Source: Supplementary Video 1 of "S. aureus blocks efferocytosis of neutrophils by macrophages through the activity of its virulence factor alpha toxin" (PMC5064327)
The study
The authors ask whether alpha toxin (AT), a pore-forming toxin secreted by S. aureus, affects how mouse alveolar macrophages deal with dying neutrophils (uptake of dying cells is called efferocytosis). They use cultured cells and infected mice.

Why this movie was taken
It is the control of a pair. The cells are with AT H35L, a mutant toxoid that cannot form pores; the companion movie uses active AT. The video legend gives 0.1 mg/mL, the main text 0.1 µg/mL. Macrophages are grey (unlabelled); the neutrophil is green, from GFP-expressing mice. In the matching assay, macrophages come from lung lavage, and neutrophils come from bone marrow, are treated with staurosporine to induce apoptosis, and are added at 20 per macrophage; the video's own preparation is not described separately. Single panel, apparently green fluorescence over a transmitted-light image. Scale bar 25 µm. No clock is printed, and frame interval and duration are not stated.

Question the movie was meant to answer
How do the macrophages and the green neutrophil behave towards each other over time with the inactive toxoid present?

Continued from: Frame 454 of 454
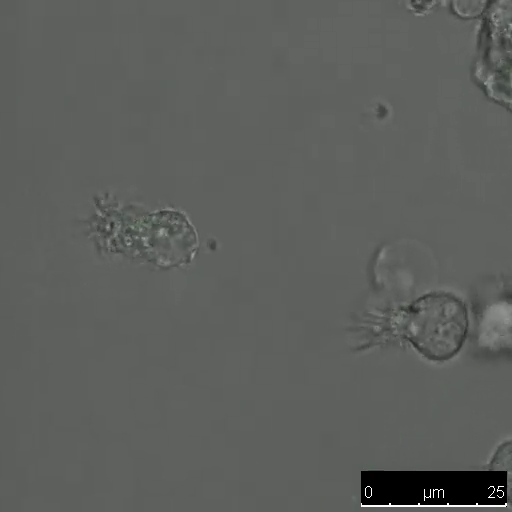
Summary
Efferocytosis needs recognition, adhesion and then an actin-driven cup that seals the corpse in a phagosome before it leaks. Here the macrophage got as far as probable adhesion. From frame 1 a round, GFP-filled neutrophil sat beside a faint, GFP-free body about 12 µm wide at the macrophage's front, probably the ghost of a cell that had already lysed. Through about frame 64 the neutrophil swung around the macrophage at roughly 16 to 18 µm between centres, and the ghost often pivoted the same way, as if the two were linked. The neutrophil then drew closer, reaching about 13.5 µm by frame 113 and 12 µm by frame 176, with swings of 3 to 5 µm but no cup. GFP dips in this period reversed, even one that almost emptied the outline near frames 101–103, so they were probably focus changes.

Between frames 181 and 183 the neutrophil's GFP became even and almost vanished without returning, so it probably lysed outside the macrophage. The macrophage towed the lobed remains (frames 196–226), which later paled and were lost near frame 328. A faint ring beside the macrophage persists to frame 454, but it was visible together with those remains and matches the ghost present at the start. The macrophage had rounded over a tuft of probable retraction fibres, with no sign of lysis.

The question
The movie answers this partly. With toxoid present, one macrophage kept a neutrophil at its front and later moved with its remains, but no complete engulfment is visible. Frames 1–176 show prolonged proximity, probably with contact partly through the older ghost; frames 181–183 show the GFP loss; frame 226 shows the towing that best supports attachment. GFP loss alone could be mistaken for uptake and digestion, but remains were still visible outside for over 100 frames. Their later disappearance, and a compartment near frames 266–283, leave piecemeal uptake possible but unproven. The distant macrophage never touched this neutrophil. The companion movie with active toxin follows a different kind of neutrophil: it crawls, changes shape, keeps its GFP, passes close to a macrophage and moves off uneaten. One pair per condition, without a clock and with neutrophils in different states, cannot show a typical outcome or the toxin's effect.

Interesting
1. The neutrophil lost its GFP within two frames while resting near the macrophage's spikes, and in the middle frame a faint GFP haze reached a few micrometres beyond its outline before fading. This fits membrane rupture in secondary necrosis, and I am fairly confident of it; image compression could exaggerate the haze. Other work notes that neutrophils readily pass from apoptosis to secondary necrosis (PMC5797608). Propidium iodide with z-stacks would test rupture; neutrophils imaged alone and at lower light would test whether contact or light contributes.

2. The macrophage seems to keep two dead cells, an old ghost and a fresher neutrophil, without forming a cup around either. Recognition may be separable from engulfment, or the ghost may occupy the contact and keep the neutrophil at a distance. Confidence is moderate for attachment, moderate for the ghost's identity because it is hard to follow between about frames 172 and 245, and low for cause. Actin and phosphatidylserine reporters, with MerTK or Rac blockade, could separate the steps.

3. Both macrophages end with tufts on the same side and bodies displaced the other way, although only one holds a corpse. A shared chemical cue, flow or coincidence could explain this. The pattern is visible, but the cause is a guess. Tracking many cells in still medium and in controlled gradients would test it.

